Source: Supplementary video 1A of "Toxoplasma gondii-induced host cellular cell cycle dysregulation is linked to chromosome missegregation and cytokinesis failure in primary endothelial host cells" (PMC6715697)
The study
The authors infect primary bovine umbilical vein endothelial cells (BUVEC) with T. gondii tachyzoites (RH strain, 5 parasites per cell) and test how infection affects host cell proliferation, mitosis and division.

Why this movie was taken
It belongs to the live recordings used to follow single host cells through division. Phase contrast, no fluorescent marker, on an inverted microscope with a temperature- and CO2-controlled stage incubator. Two fields are shown side by side, each with a printed label giving the authors' classification. Infected layers contain both infected and non-infected cells, and non-infected layers were also recorded; the paper does not say which condition each panel shows. By the methods, recording began 3 h after infection. The printed clock runs from 00:00:00 to 16:34:00 (read as h:min:s), about 7 min per frame over 143 frames; the text gives 20 or 21 h of recording. There is a scale bar, but its length is not given.

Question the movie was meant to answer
When cells in these cultures enter mitosis, how does each division proceed and end?

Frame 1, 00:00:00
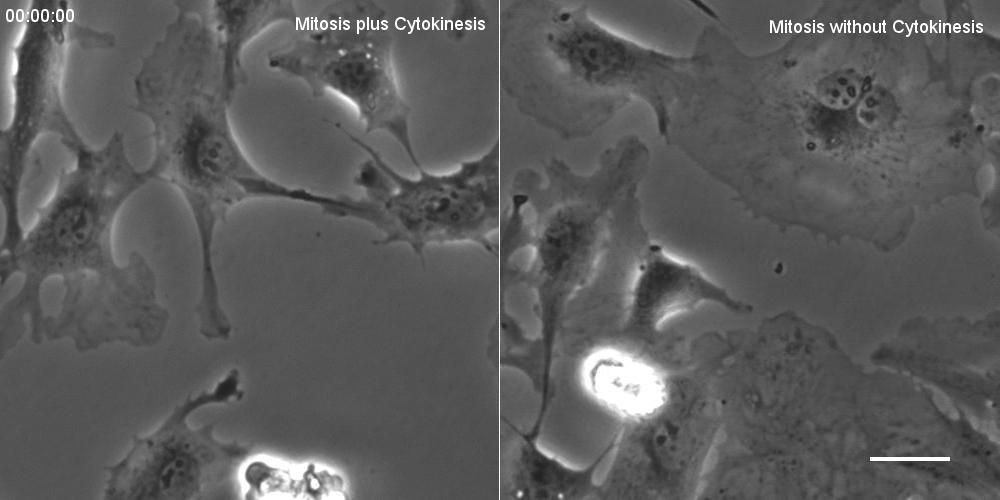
These are primary endothelial cells, the flat lining cells of a vein, grown as a sparse layer. To divide, such a cell normally duplicates its DNA and centrosomes, loosens its focal adhesions and stiffens its actin cortex into a sphere. It then segregates its chromosomes on a spindle, and an actomyosin ring pinches the cytoplasm in two before the daughters respread. Mitosis and cytokinesis are separable: if the ring fails or the furrow regresses, one cell keeps both chromosome sets, usually as two nuclei. The recording tests which outcome follows each mitosis in cultures that may contain *Toxoplasma*, although neither panel's infection status is given and I cannot identify parasites here.

Most cells are now in interphase: they are spread and anchored by long processes, with intact nuclei containing dark nucleoli. Open substrate between them leaves room to migrate and divide. In the field labelled as lacking cytokinesis, one very broad cell already holds two abutting nuclei, consistent with an earlier failed division, though fusion could produce the same state. Below it, a rounded, strongly refractile cell may be mitotic or dying; its later behaviour should decide. The lumpy refractile cell at the edge of the other field looks more like a dying cell or a cluster of detached ones.

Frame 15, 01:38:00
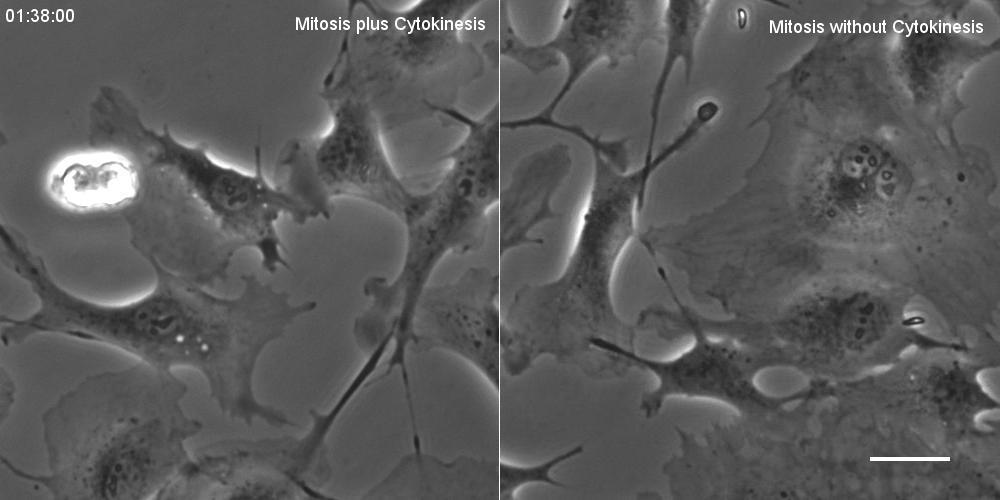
In the field labelled as completing cytokinesis, an endothelial cell goes from spread interphase to dividing within about 30 minutes. It is still flat at 01:10, a refractile sphere at 01:24, and now elongated, with two internal masses and a slight waist. This fits anaphase with early furrowing: the spindle has probably separated the chromosomes, and RhoA signalling from the midzone would now be driving the actomyosin ring. Separation is not yet complete.

In the other field, the rounded cell was mitotic, and it divides. At 00:00 it was already elongated, as in anaphase. By 00:14 one flattening body lies against a second, still refractile one, and by 00:28 two dark, spread cells lie side by side with a sharp bright boundary between them. They draw apart, each with its own dark centre, by 00:56. They are its daughters, whose cortex has relaxed and adhesions re-formed, so this mitosis does not fit the panel's label. The binucleate cell stays in interphase.

My earlier reading of the lumpy refractile cell as dying is also doubtful: at 00:07 two flattening bodies with a bead between them replace it, so it may have been finishing a division, though the edge hides most of it.

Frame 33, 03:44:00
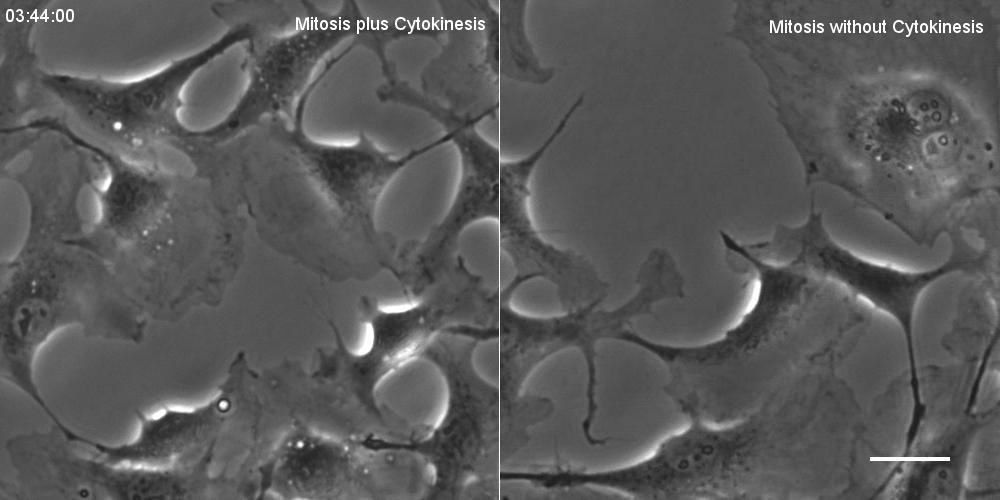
The dividing endothelial cell completes cytokinesis, quickly at first and then slowly. By 01:45 a deep furrow splits it into two lobes and by 01:52 these are two flattened bodies, so the ring has closed and the cortex has relaxed enough for adhesions to re-form. This confirms the earlier anaphase reading. As the daughters crawl apart a thin strand still joins them, with a small dark swelling along it at 02:20 and a refractile bead at one end that was already in the cleft just after furrowing. This is probably the intercellular bridge, and either could be midbody material, though phase contrast cannot prove it. The strand is drawn out thin and still intact at 02:55; by 03:02 the bead caps a free process. The bridge has therefore probably been cut 70 to 77 minutes after the furrow, by ESCRT-III as in other cells, with the crawling daughters pulling on it.

In the other field the binucleate cell keeps both nuclei and their nucleoli and does not enter mitosis; the nuclei shift slightly within it. The two daughters of the earlier mitosis become hard to tell from their migrating neighbours, so I cannot follow when their bridge is cut.

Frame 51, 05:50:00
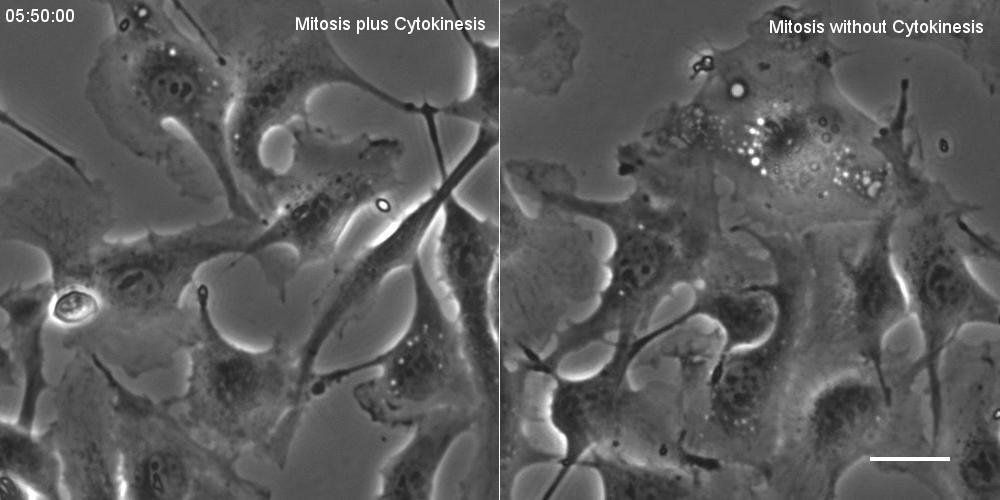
In the field labelled as completing cytokinesis, a second endothelial cell divides. Spread at 04:05, it is a refractile teardrop at 04:12 and a sphere by 04:19, still tethered by a process. At 04:26 it is two lobes with a deep furrow, each with a dark centre and a blebbing surface, as when cortical pressure escapes during constriction. Chromosome separation and most of the ring's closure therefore fit within seven minutes. By 04:40 two dark daughters are flattening side by side. Later a neighbour draws in between 05:29 and 05:43, keeping a process, and is a small refractile body at 05:50; this may be mitotic rounding, contraction or death.

In the other field, the binucleate cell pushes a broad lamella into open substrate between 04:05 and 05:29, probably by Rac- and Arp2/3-driven actin assembly, while its neighbours crowd in below. Carrying two nuclei therefore does not stop it from polarising and crawling. Both nuclei and their nucleoli are distinct until 05:29. By 05:50, bright vesicles have gathered around its centre and the nuclear outlines are harder to read. Swollen endosomes, lipid droplets or stress vacuoles could explain this; it has not rounded, and dark nucleolus-like spots persist, so I would not call it mitosis.

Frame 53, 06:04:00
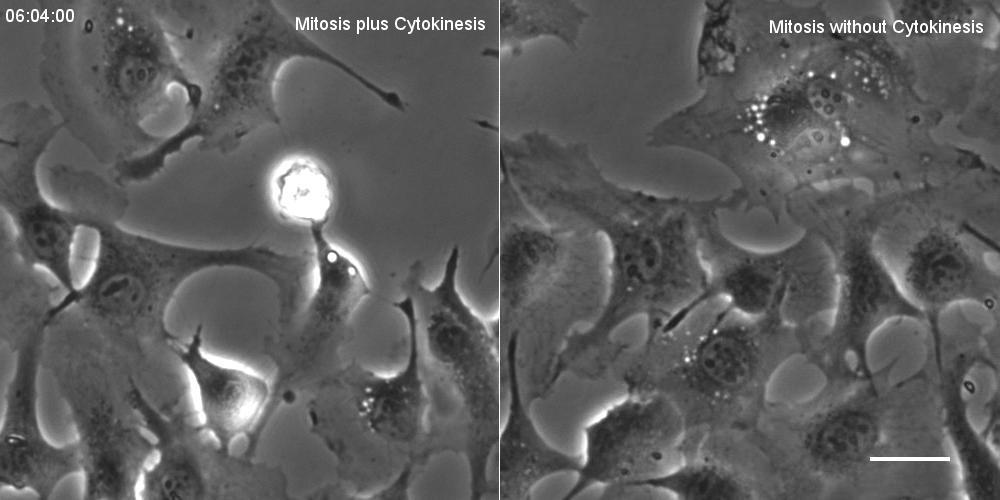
In the field labelled as completing cytokinesis, one endothelial cell has probably just rounded up and a second is starting to. At 05:57 the first is still attached but drawn in, with a spiky margin; by 06:04 a refractile sphere lies near its place, touching a neighbour's process. Mitotic entry would do this, as Cdk1 activity loosens adhesions and cortical myosin and osmotic swelling round the cell. Its irregular edge also fits death-related blebbing, and a drifting detached cell is possible; a furrow would decide. The second cell, below, was flat at 05:50 and is now thick and bright-edged with its process retained, consistent with early rounding or simple contraction. The small refractile body of 05:50 is gone by 05:57, and one spread cell with distinct nucleoli lies beside its place. Nucleoli would not be expected so soon after a mitosis, so it probably only contracted and respread, though I cannot prove that this is the same cell.

In the other field, the binucleate cell's two nuclei and nucleoli are distinct again beside the persisting vesicles, confirming interphase: the vesicles had only obscured them.

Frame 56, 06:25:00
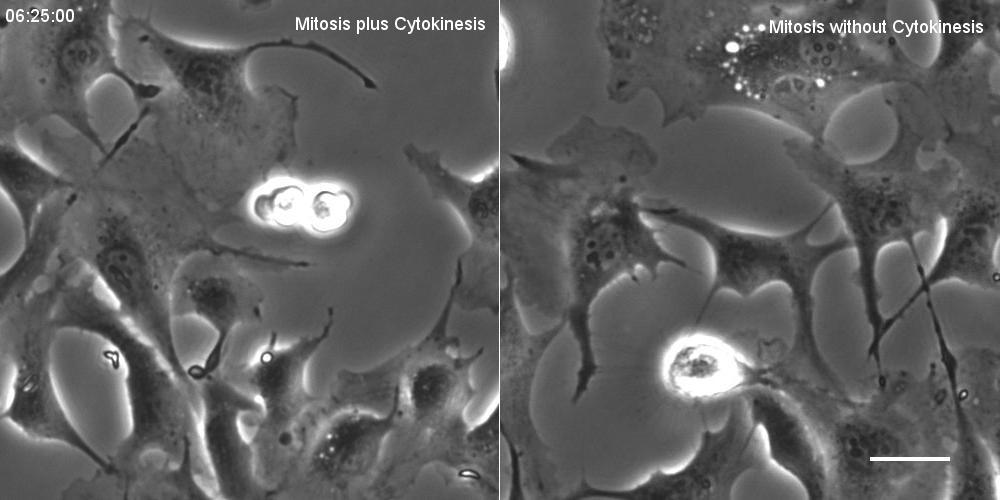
In the field labelled as completing cytokinesis, the rounded cell was mitotic, which settles the doubt I left over death. Its spiky outline smooths into a sphere by 06:11, around a dark central mass that is probably the condensed chromosomes. By 06:25, seven minutes after it was last a single sphere, it is two refractile lobes separated by a deep furrow. Anaphase and most of the ring's constriction therefore fit within that gap. The extra bulge on one lobe is probably a polar bleb, where cortical pressure escapes during constriction. Full separation is not yet shown. My suggestion that the second cell was rounding was wrong: it has spread flat again, so it only contracted.

In the other field, a vesicle-bearing cell with one visible nucleus has probably entered mitosis. Its nucleoli and nuclear outline fade by 06:18, as expected near nuclear envelope breakdown. By 06:25 it has pulled in to a refractile teardrop, baring substrate but keeping a tail. Retraction during death remains possible. The binucleate cell stays in interphase.

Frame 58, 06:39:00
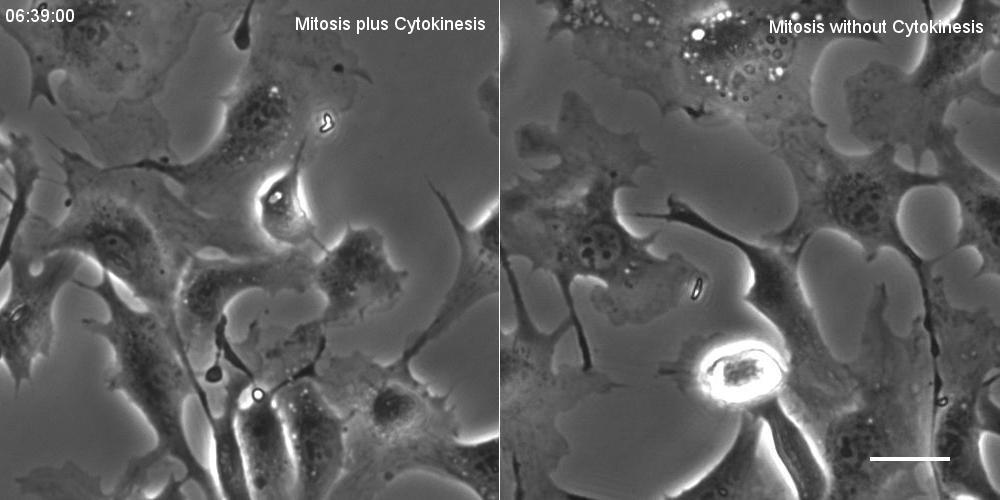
In the field labelled as completing cytokinesis, the furrow does not regress: the dividing cell becomes two bodies. By 06:32 only a narrow neck joins them, so the actomyosin ring has constricted nearly fully. The daughters exit mitosis unevenly. One is already flattening while its sister is still a refractile sphere. By 06:39 the first has spread with a ruffled margin, and the sister is tapering and putting out processes. As Cdk1 activity falls, the cortex probably softens and integrin adhesions re-form, perhaps sooner where a daughter has better contact with substrate. A thin strand still runs between them, probably the intercellular bridge, so abscission is not shown.

In the other field, the teardrop cell rounds into a smooth oval, losing its tail and leaving fine retraction fibres on the substrate. Its dark, band-like central mass and lack of blebbing favour mitosis over death. The mass is probably condensed chromosomes gathering near metaphase, though no anaphase or furrow is visible yet.

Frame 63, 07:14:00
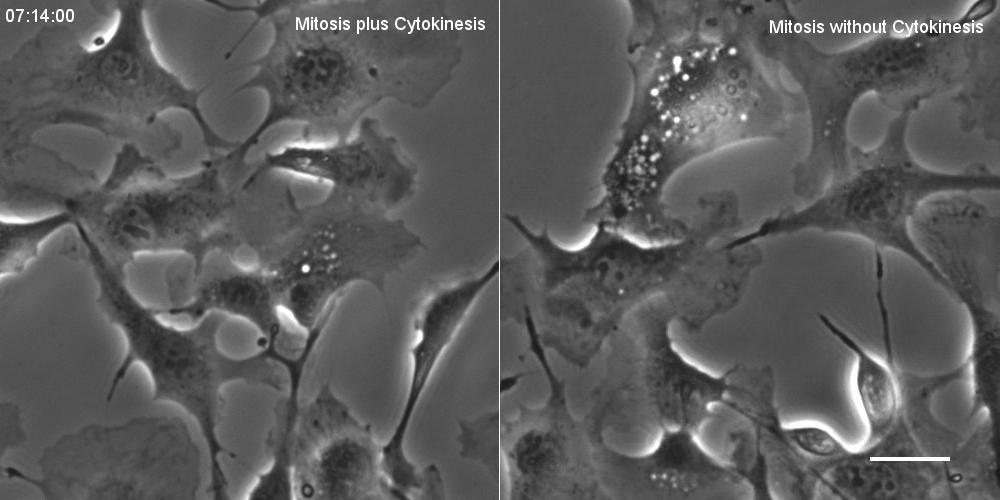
In the field labelled as lacking cytokinesis, the rounded cell was mitotic: it enters anaphase and furrows. By 06:46 the single band has become two masses, one in each lobe of a deeply waisted cell, so chromosome separation and early ring constriction fit within seven minutes. By 06:53 the lobes are flattening and crawling apart while a broad, streaked band of cytoplasm, or overlapping processes, still spans them. It thins to strands by 07:00. At 07:14 a process still seems to reach one lens-shaped daughter, but overlapping neighbours hide whether it is continuous. Furrow initiation therefore did not fail here; regression remains possible, or the label may refer to another cell.

In the other field, both daughters respread. I see no strand between them from 06:53, so the bridge has probably been cut, or become too thin to resolve.

The binucleate cell withdraws its lower lamella by 07:14, probably by myosin contraction. Nucleolus-like spots persist, so this is not mitotic rounding.

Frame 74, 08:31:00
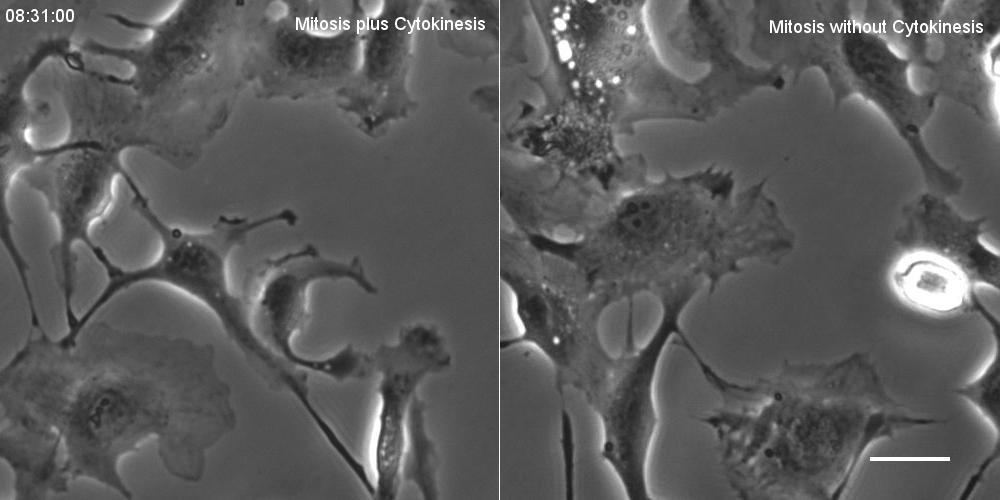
In the field labelled as lacking cytokinesis, another endothelial cell has probably entered mitosis. Still spread at 08:03, it had pulled into a refractile teardrop by 08:17 and is now a smooth oval around a central mass, probably condensed chromosomes. Loss of adhesion and cortical stiffening therefore took at most 14 minutes. Its smooth, unblebbed outline argues against death, but no anaphase or furrow shows yet, so this cell can test the panel's label. The earlier pair respreads by 07:28 and then merges into overlapping neighbours; I see no regression but cannot trace both daughters.

The binucleate cell keeps several distinct nucleoli through at least 07:56, so it remains in interphase. Its vesicles look larger and brighter by 08:31, perhaps through fusion or accumulation; a dark granular mass beside it remains unidentified.

In the other field, a cell near the edge divides. It is a sphere around a dark central mass at 07:56 and 08:03, becomes a lumpy, blebbing pair at 08:10, and by 08:17 one body is flattening beside its still refractile sister. Two spread cells meet along a bright seam at 08:24. The edge hides part of the furrow, but one body has clearly become two. Elsewhere cells migrate, opening bare substrate.

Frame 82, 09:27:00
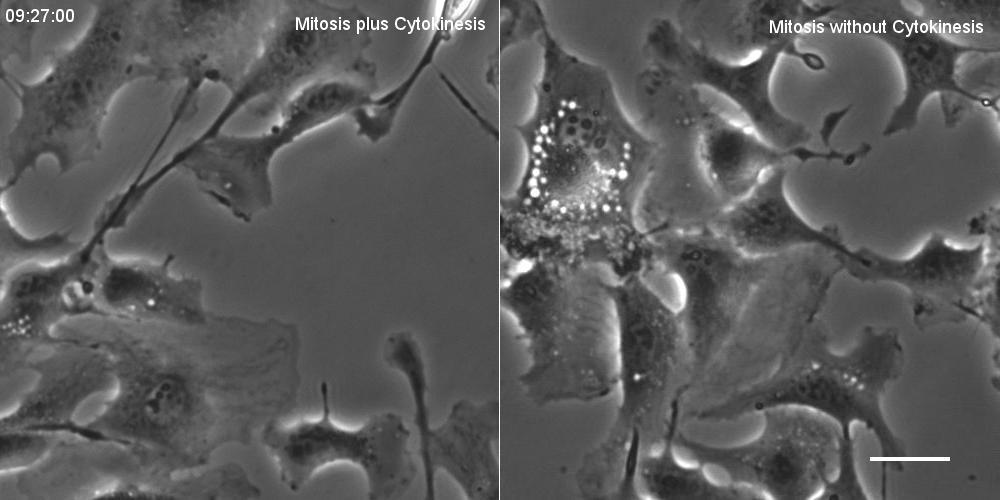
In the field labelled as lacking cytokinesis, the oval cell was mitotic, and it furrows. By 08:38 its single central mass has become two, one in each lobe of a pinched body, so chromosome separation and early ring constriction fit within seven minutes. By 08:45 two dark bodies lie side by side with a bright boundary between them, flattening as their adhesions re-form, and by 08:59 they have spread among their neighbours. This division therefore does not support the panel's label either.

A second cell, below, also divides. It is still spread at 08:38 and by 08:45 is a refractile oval, fringed by retraction fibres, around a compact mass, probably its condensed chromosomes. At 08:52 cell and mass have both lengthened, as expected in anaphase. By 08:59 one refractile lobe abuts a flattened sister across a sharp boundary, and by 09:06 both are spreading, with a dark strand across the narrowing gap that may be the intercellular bridge. Going from flat cell to two daughters took about 20 minutes.

The vesicle-bearing binucleate cell stays in interphase: its nucleoli remain distinct, with the vesicles now ringing its centre.

In the other field I see no clear division; cells mostly migrate, and the broad one extends its lamella.

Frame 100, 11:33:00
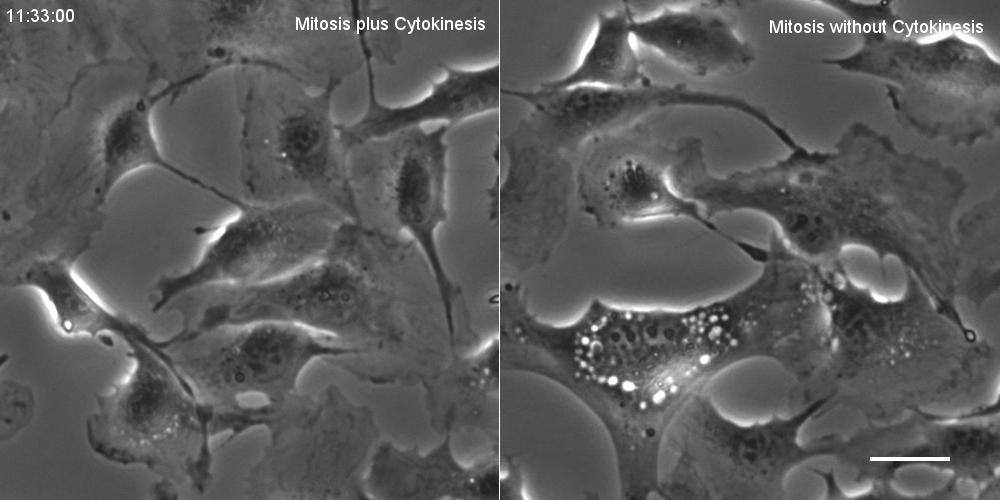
In the field labelled as lacking cytokinesis, another endothelial cell divides. Flat at 11:12, it is drawn in and refractile by 11:19, still held at its corners by processes. At 11:26 it is two lobes meeting at a narrow neck, and by 11:33 two flattening daughters touch at one dark point, probably the midbody. It furrows without ever becoming a sphere in these frames, so attachment at its corners did not prevent cytokinesis.

The binucleate cell changes shape without dividing. Its nuclei and several nucleoli are distinct at 10:09, ringed by vesicles. By 10:30 it is a thick band between two bare gaps, its vesicle-rich half intensely refractile, yet ring-like nucleoli can still be made out. They are hard to read at 10:37 and clear again by 10:44, too short a gap for a mitosis. It keeps its attachments, so actomyosin contraction as neighbours pull away is the likely cause. By 11:33 the nucleoli lie in a row between vesicle clusters. The dark granular mass lies clear of it at 10:09, so it is probably separate debris or a dying cell's remnant, and not part of its cytoplasm.

In the other field, migrating cells and broad lamellae fill most of the open substrate. Two cells face each other closely at 10:09, but two were already there at 09:27 and I see no rounding, so crawling explains this better than division.

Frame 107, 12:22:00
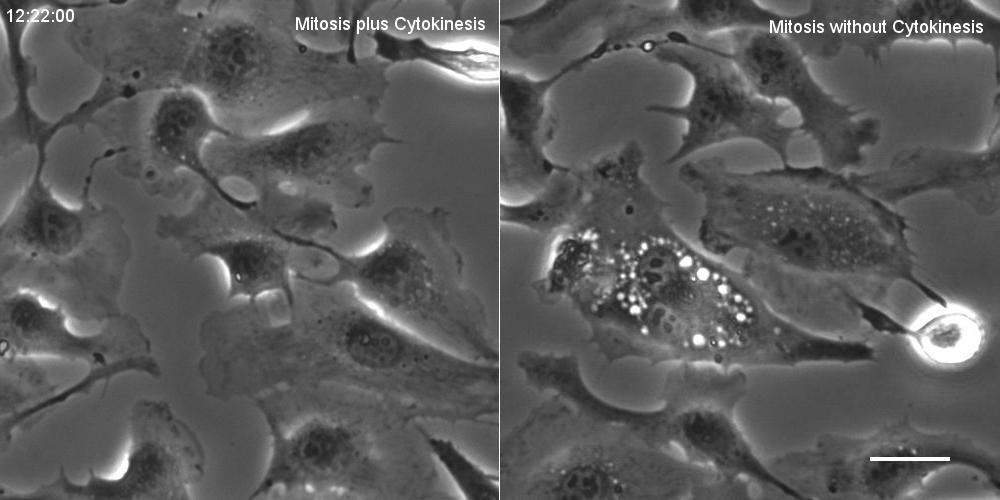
In the field labelled as lacking cytokinesis, an endothelial cell beyond the tip of the binucleate cell's process has probably entered mitosis. It was low and dark at 12:08, with most of it perhaps out of view. By 12:15 it is a refractile teardrop, and by 12:22 a smooth sphere around a granular central mass, probably condensing chromosomes. Its unblebbed outline argues against death. The dark process touching it could be a neighbour's or its own retained tail. No anaphase or furrow shows yet, so this is a fresh test of the label.

The binucleate cell contracts again around 12:08, then spreads a thin lamella. By 12:22 two nucleolus-bearing nuclei are distinct among the vesicles, so it is still in interphase. Dark granular patches come and go along its margin, so some are probably its own ruffling or retracting edge, which weakens my debris reading.

In the other field, a cell at the edge turns refractile at 12:15 but stays elongated, so it may be rounding or only contracting.

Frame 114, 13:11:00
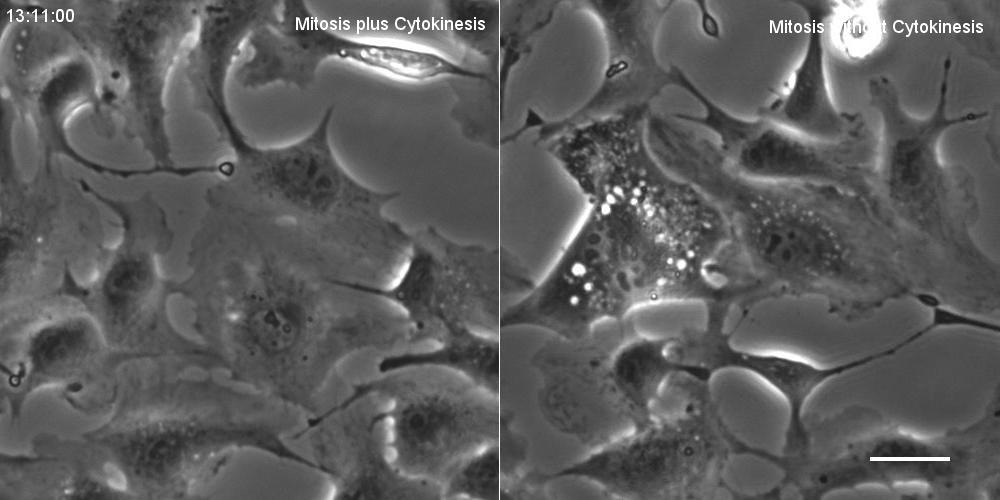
In the field labelled as lacking cytokinesis, the rounded endothelial cell was mitotic and divides into two. At 12:29 it is oval around a compact central band, consistent with chromosomes at metaphase or very early anaphase. By 12:36 a flattened body with a nucleus-like dark centre lies against a still refractile sphere, so anaphase and most furrowing fit within seven minutes. The flattened body sits where the dark process was, suggesting that process was a retained tail into which one daughter respread first. Two spread cells lie there by 12:43, then move apart. By 13:11 one daughter is drawn out between long processes, but I cannot tell whether a bridge persists.

A bridge can be followed in the pair that divided at 11:26: its strand, beaded at the former contact point, stays continuous to 12:36 and has parted by 12:43, about 70 to 77 minutes after furrowing.

Above, another cell rounds into a refractile sphere by 13:04, probably entering mitosis. It looks lobed and smaller in view by 13:11, which may be furrowing, but the edge hides the rest. The binucleate cell remains in interphase, with nucleoli visible as its granular margin shifts.

In the other field, the edge cell pulls in again at 12:57 but is a long refractile spindle by 13:04 to 13:11, never a sphere, favouring contraction.

